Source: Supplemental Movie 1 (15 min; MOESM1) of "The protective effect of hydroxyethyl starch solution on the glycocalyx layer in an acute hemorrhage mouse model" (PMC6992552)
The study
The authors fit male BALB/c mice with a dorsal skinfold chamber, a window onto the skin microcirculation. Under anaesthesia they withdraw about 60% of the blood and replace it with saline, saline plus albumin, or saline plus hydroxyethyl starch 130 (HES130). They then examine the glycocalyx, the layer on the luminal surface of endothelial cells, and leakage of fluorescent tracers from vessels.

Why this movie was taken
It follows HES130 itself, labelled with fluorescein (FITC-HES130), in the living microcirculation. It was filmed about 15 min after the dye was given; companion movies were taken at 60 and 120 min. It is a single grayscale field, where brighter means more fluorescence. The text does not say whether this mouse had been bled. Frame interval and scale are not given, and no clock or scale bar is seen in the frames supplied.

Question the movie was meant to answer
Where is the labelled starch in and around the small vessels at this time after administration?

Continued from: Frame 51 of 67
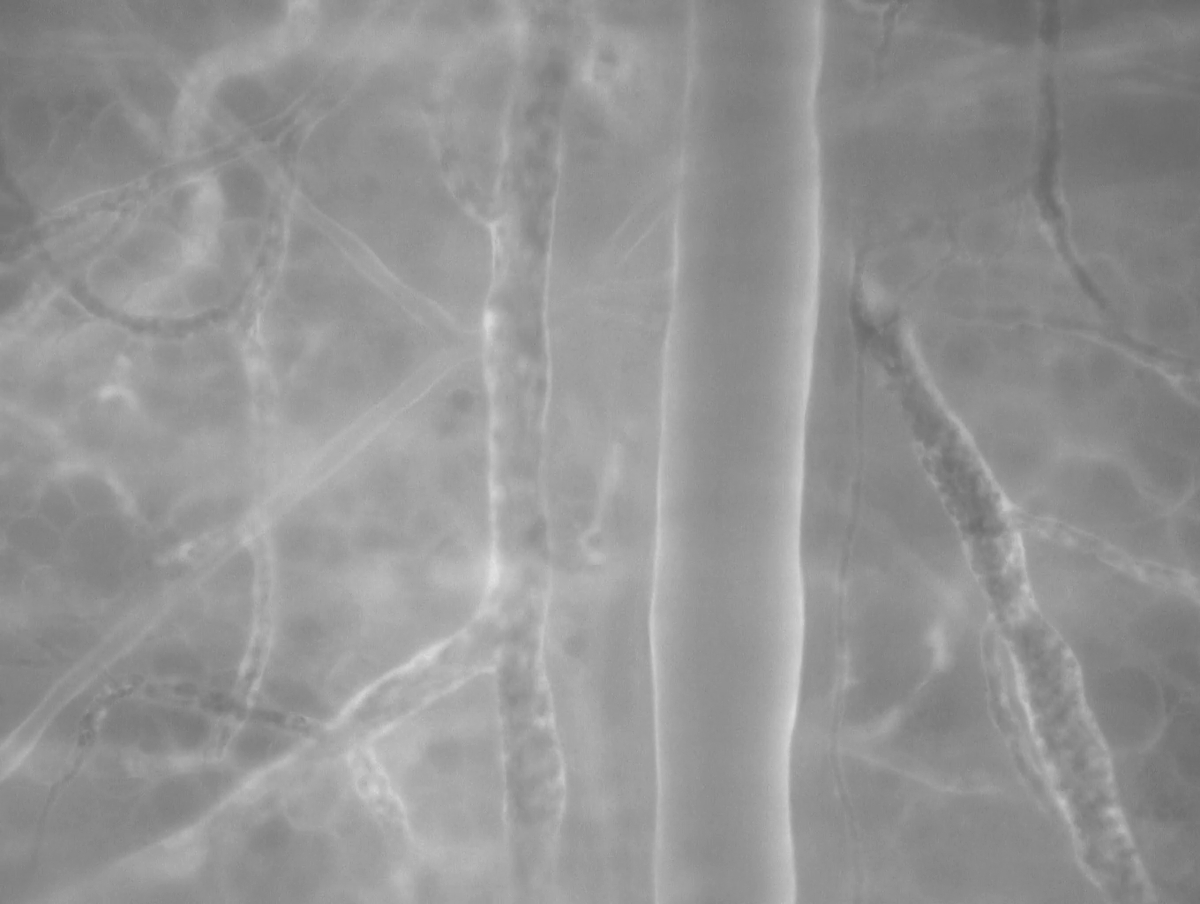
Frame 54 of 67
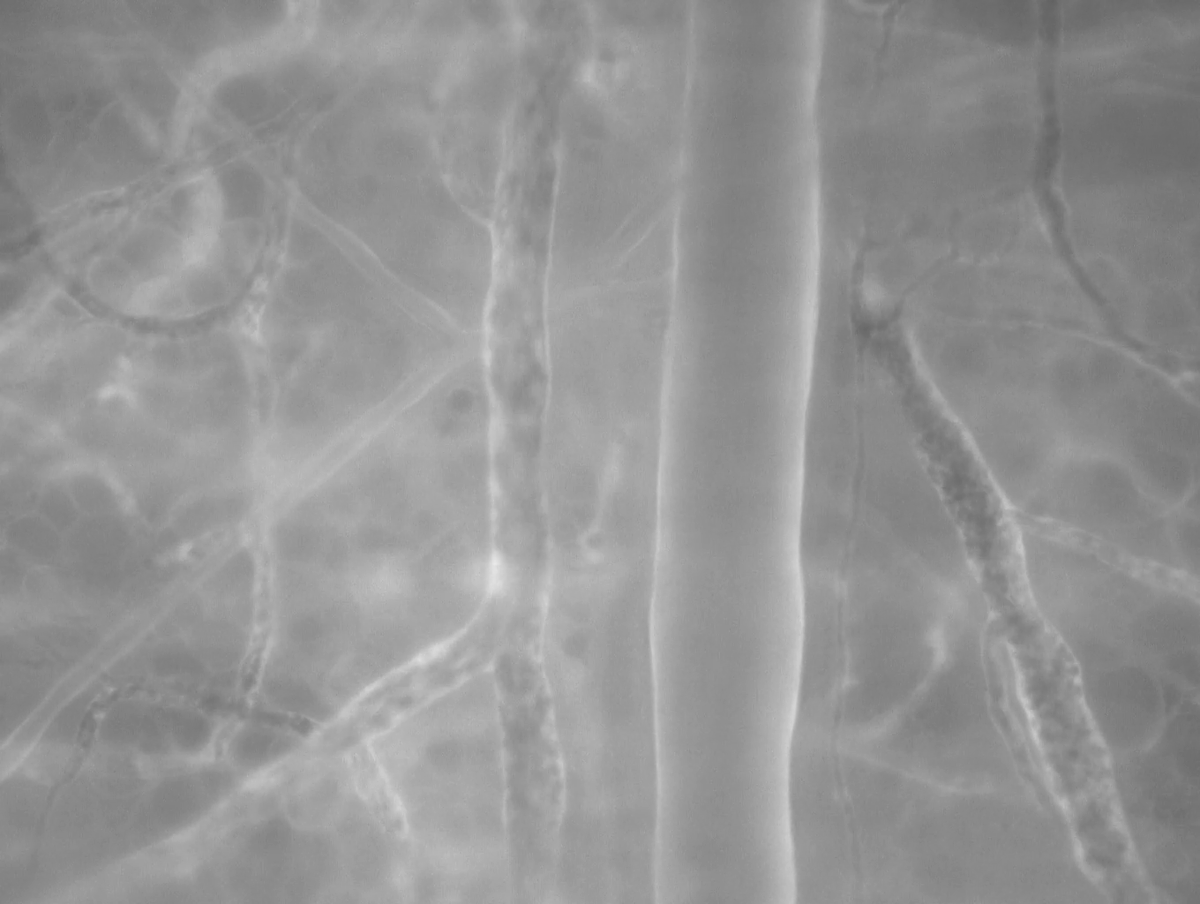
Red cells keep passing through small vessels in trains. At the dark narrow vessel's junction, thin and dark stretches alternate from frame to frame as arriving blood carries cells or starch-bearing plasma onward, while the earlier plasma gap moves out of reach up the vessel. From the tapered end of the oblique vessel, a fine twig darkens. Its content moves outward, away from the oblique vessel, so cells are probably entering it from that junction.

In the branching vessel, the connecting vessel opposite the fork loses its dark column, and the lane above its mouth breaks into separate clumps that are carried up the trunk. The side branch now delivers distinct dark cells toward the fork, while the lower column is sharply topped beneath a pale zone.

The bright spot at the fork dims and then flares in one frame. The patch beside it brightens again from its end away from the trunk, the start of another plasma-rich stretch in the deeper vessel rather than starch escape; the widest vessel's margins gain no halo.

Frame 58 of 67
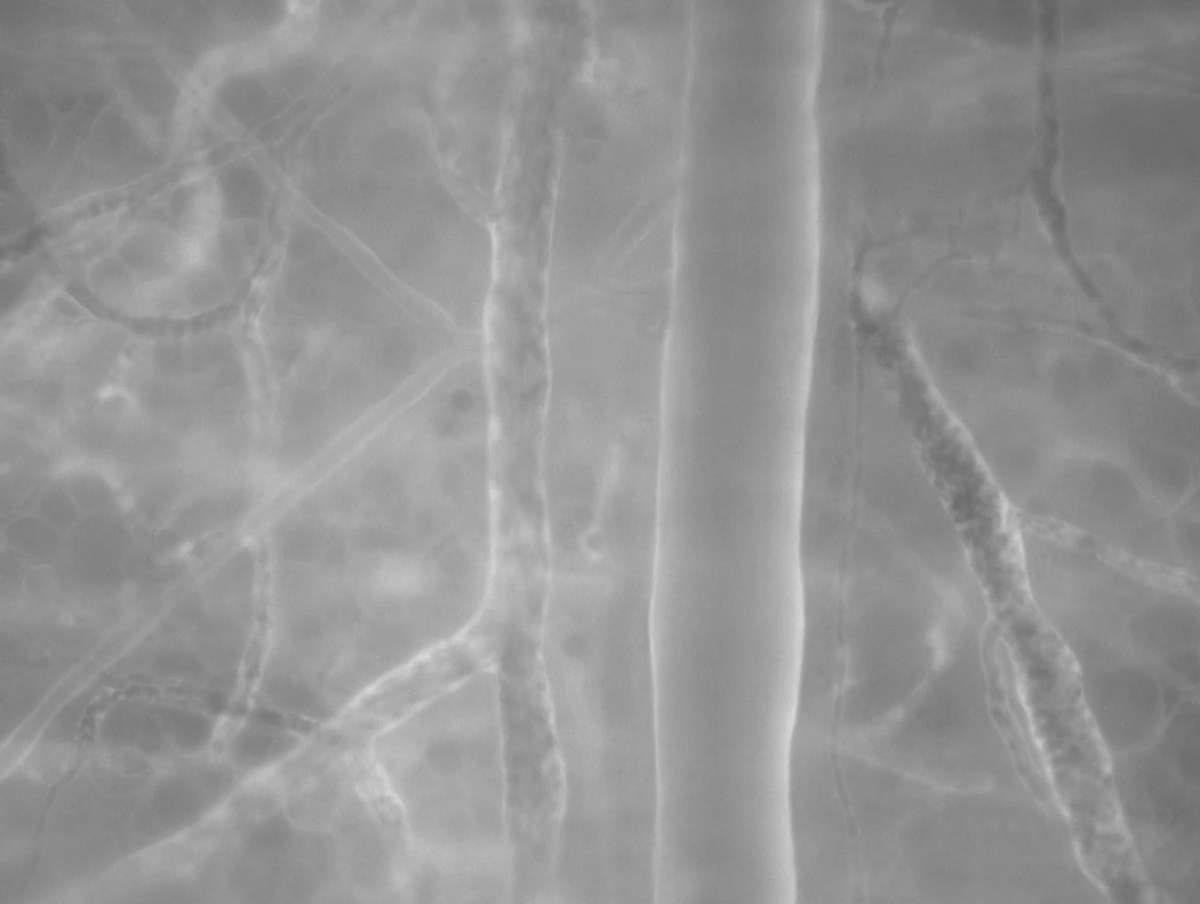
Red cells are passing in closely spaced succession through the capillary-like arc of the upper-left network. Its nearly continuous dark column has broken into regular dark segments by the last frame, as expected when starch-bearing plasma separates individual cells or small groups. The vessel's path is unchanged and its content keeps moving at its usual pace, so the segments reflect altered cell spacing.

In the dark narrow vessel, a thin pale notch now sits just past the junction with the fine vessel and hardly moves, although red cells stream by. A slow cell on the wall, perhaps a white cell, could do this; plasma would have been carried on, as the earlier gap was.

In the branching vessel, the side branch briefly delivers distinct dark cells, then a paler, streaked stream. By the last frame the lower trunk's dark column reaches farther into the fork beside that paler stream, so the column's sharp upper edge is where streams meet, not a fixed boundary.

The bright spot at the fork softens and fades, arguing against starch steadily accumulating there. The widest vessel's margins gain no halo and the tissue patches do not spread, so new leakage remains undetected.

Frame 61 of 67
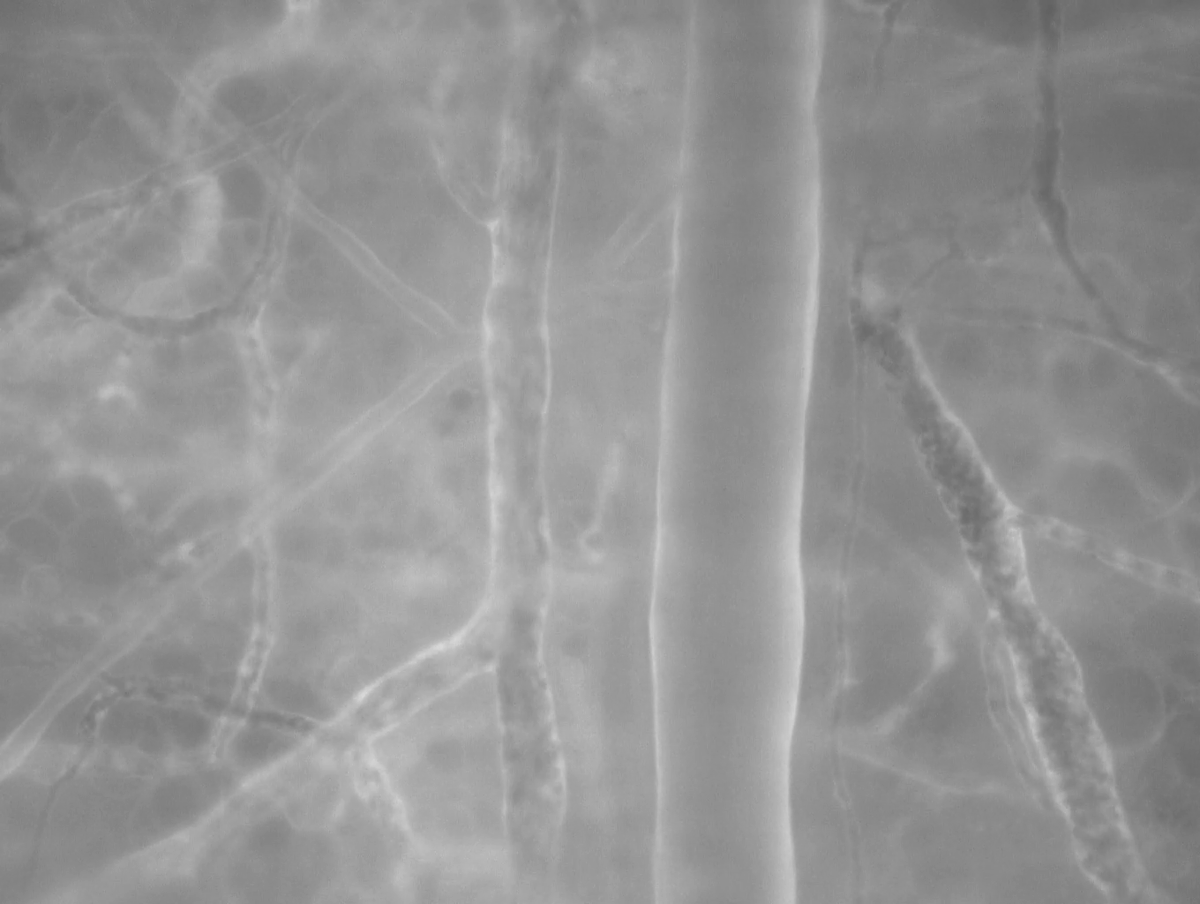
Red cells have closed up in the arc of the upper-left network, where the regular dark segments merge back into a nearly continuous column. Plasma gaps have shortened as more closely spaced cells arrived; flow itself has not slowed, so the single-file spacing was one stretch of a continuously perfused capillary.

In the branching vessel, the side branch's distinct cells give way to a paler, starch-rich stream and then partly return, while the lower trunk's dark column still runs up into the fork. Both tributaries keep flowing toward the fork with fluctuating cell content. In the dark narrow vessel, the pale notch just past the junction persists almost in place while red cells pass, which strengthens a slow or adherent cell over a plasma gap.

The diffuse patch between the trunk and the beaded vessel loses its bright centre because that brightness slides toward the trunk and dims. Escaped starch should not move in one direction and clear this quickly, so plasma in a deeper, unfocused vessel explains it better. The widest vessel's margins remain sharp and gain no halo, so new leakage is still undetected.

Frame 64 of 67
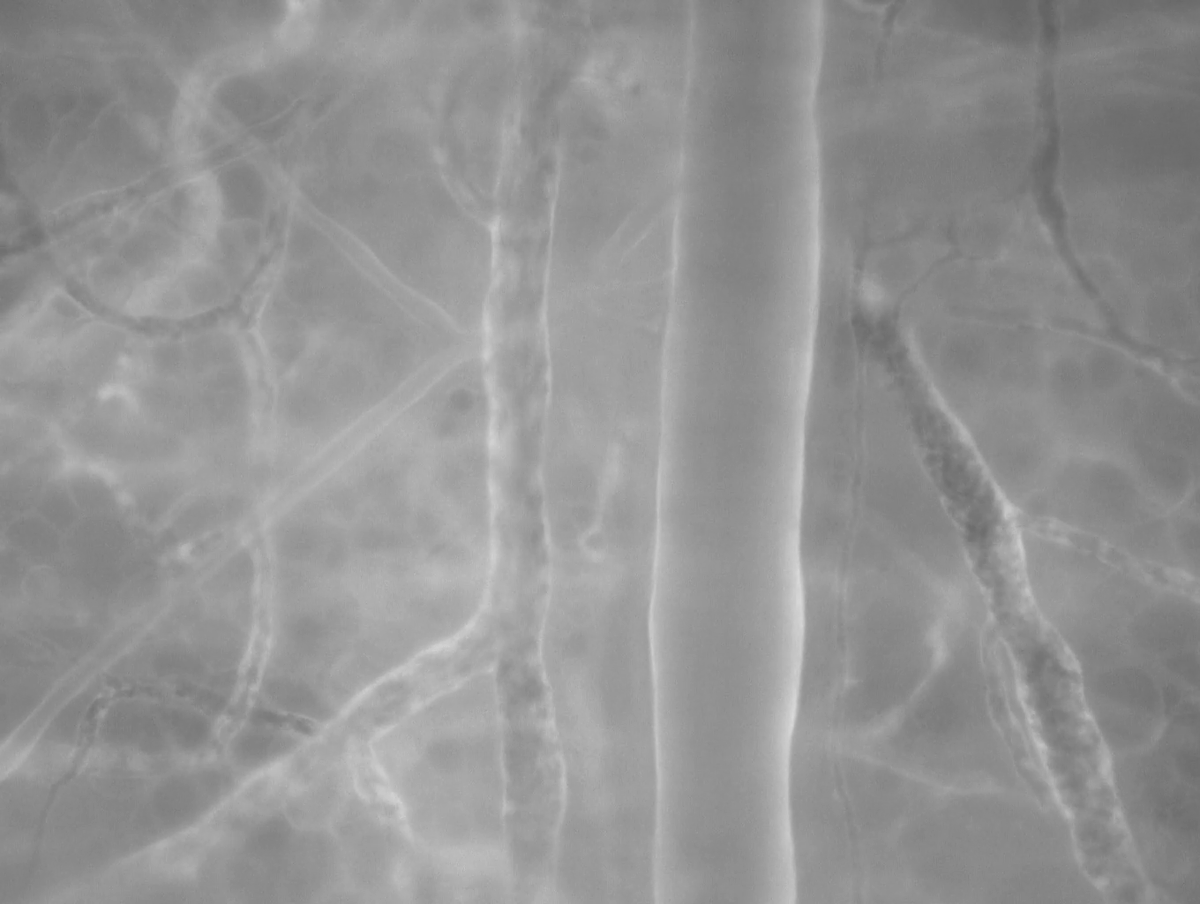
Some of the brightest starch signal beside the upper-left network is still inside a vessel. The curved bright patch within the arc is continuous with the pale, winding vessel above it, and faint brightness variations travel from the patch up into that vessel. It is therefore a plasma-rich tube carrying blood behind the arc, not starch spreading through tissue, although its red cells are too blurred to see individually.

Red cells keep thinning and regrouping in the small vessels. The lower-left loop's dark column near the side branch becomes more broken, and the tube below that branch turns paler, as starch-bearing plasma takes the place of cells; both carry their contents toward the side branch. The side branch shows distinct cells briefly, then pale streaks again, on their way to the fork. The pale notch in the dark narrow vessel still creeps while cells pass it.

The patch beside the trunk does not regain its bright centre, and the widest vessel's margins gain no halo. New leakage remains undetected, while wall-bound starch still cannot be separated from marginal plasma.

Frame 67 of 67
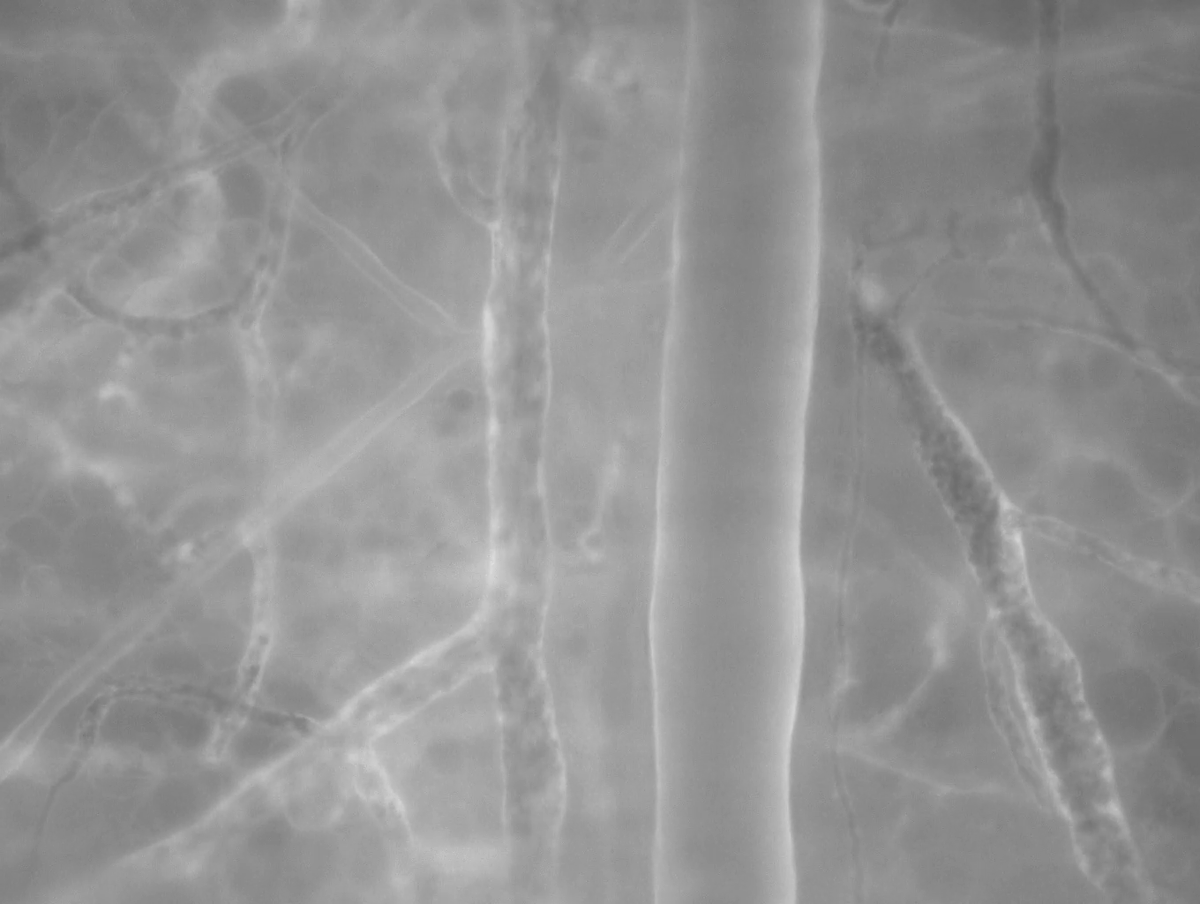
Red cells are now passing sparsely through the beaded vessel left of the branching trunk. Its lower part was mostly pale, then isolated dark cells enter one or two at a time and advance toward the arc, with starch-bearing plasma between them, so this small vessel is perfused at a low, fluctuating cell content. The narrow branch off the oblique vessel still brings a mixture of cells and plasma into it.

At the fork, a bright spot flares on the side-branch wall for one frame and then softens, as plasma again reaches that wall in the deeper vessel behind it; starch accumulating there should stay bright. The lower trunk and side branch still feed the fork, and their mottling leaves along the upper trunk.

By the end, labelled starch is most clearly seen in flowing plasma and along vessel margins, where wall-bound starch remains unseparated. No halo grows around the widest vessel, and tissue brightness has drifted slightly down rather than up, so this short record shows no progressive leakage, but it cannot exclude slow or earlier escape.

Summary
Skin microvessels carry red cells in plasma through endothelial tubes. FITC-HES130 labels the plasma, and red cells exclude it, so local brightness follows the changing mix of cells and plasma. About 15 minutes after dosing, frame 1 already shows starch outlining the vessels. No frame interval is given, so timing within the movie is by frame number.

Flow is continuous and its direction is readable in every vessel whose cells are resolved. The lower trunk and side branch flow into the fork and leave along the upper trunk about twice as fast as the lower column, so the branching vessel is a venule. The narrow branch empties into the oblique vessel, which is probably a venule too. Beyond it, blood divides at a junction: most cells go up the dark narrow vessel, and a red-cell train runs along the fine vessel in frames 31–36. A plasma gap crosses the dark narrow vessel in frames 46–54, so it was never stalled. The widest vessel keeps a smooth lumen between bright margins, probably because fast cells blur together.

Several bright patches proved to be probable vessels, because their brightness moves along a path. None spreads outward, and focus and position stay steady.

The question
The movie answers this partly. Labelled starch is most clearly inside vessels, in plasma between red cells and along the margins, including plasma-rich vessels lying out of focus. The widest vessel's bright margins persist without a growing halo, and tissue brightness does not rise. The movie does not show whether starch at the margins is free in a cell-poor plasma layer, bound to endothelium or held within glycocalyx. In companion movies of this same field, those margins are still brighter than lumen and neighbouring tissue at 60 and, more weakly, 120 minutes, while the lumen is by then darker than the tissue; plasma clearance, slow escape or both could cause that. In later work in this mouse model, the same tracer lay on inner vessel walls in groups not infused with HES130 but was uniform in groups that were (PMC9870981). Diffuse tissue glow is present from frame 1, so earlier escape cannot be excluded without a pre-dye image. The unstated bleeding status prevents any conclusion about hemorrhage or glycocalyx damage.

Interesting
1. The widest vessel's starch-bright margins stay continuous while wall beads in the branching venule come and go. This could mean a stable cell-poor plasma layer, starch retained at the wall, or both. The vessel is probably an arteriole, since in the companion movies it narrows by roughly a fifth to a quarter between 60 and 120 minutes while the venule hardly changes. I am sure of the persistence, not the cause. Confocal imaging with a glycocalyx lectin and labelled red cells, followed by glycocalyx-degrading enzyme or dye washout, could separate them.

2. Cell content in small vessels rises and falls although flow never stops or reverses (fine vessel, frames 31–36; arc, frames 57–61). Unequal sharing of cells at upstream branch points could produce these trains. Confidence is high for continuous flow and moderate for the cause. Counting labelled cells in both daughters of the junction beyond the oblique vessel would test it.

3. A dark lane runs along the upper trunk wall opposite the side branch (frames 36–52), beginning at a small connecting vessel that is itself darkest then. It is probably a red-cell-rich tributary stream that stays unmixed, held with moderate confidence because cells inside that vessel are not resolved. Labelled cells followed from it into the trunk would settle this.

4. From about frame 55 a pale notch creeps along the dark narrow vessel while red cells pass it. It may be a white cell slowed by the wall; a leukocyte label would show this.

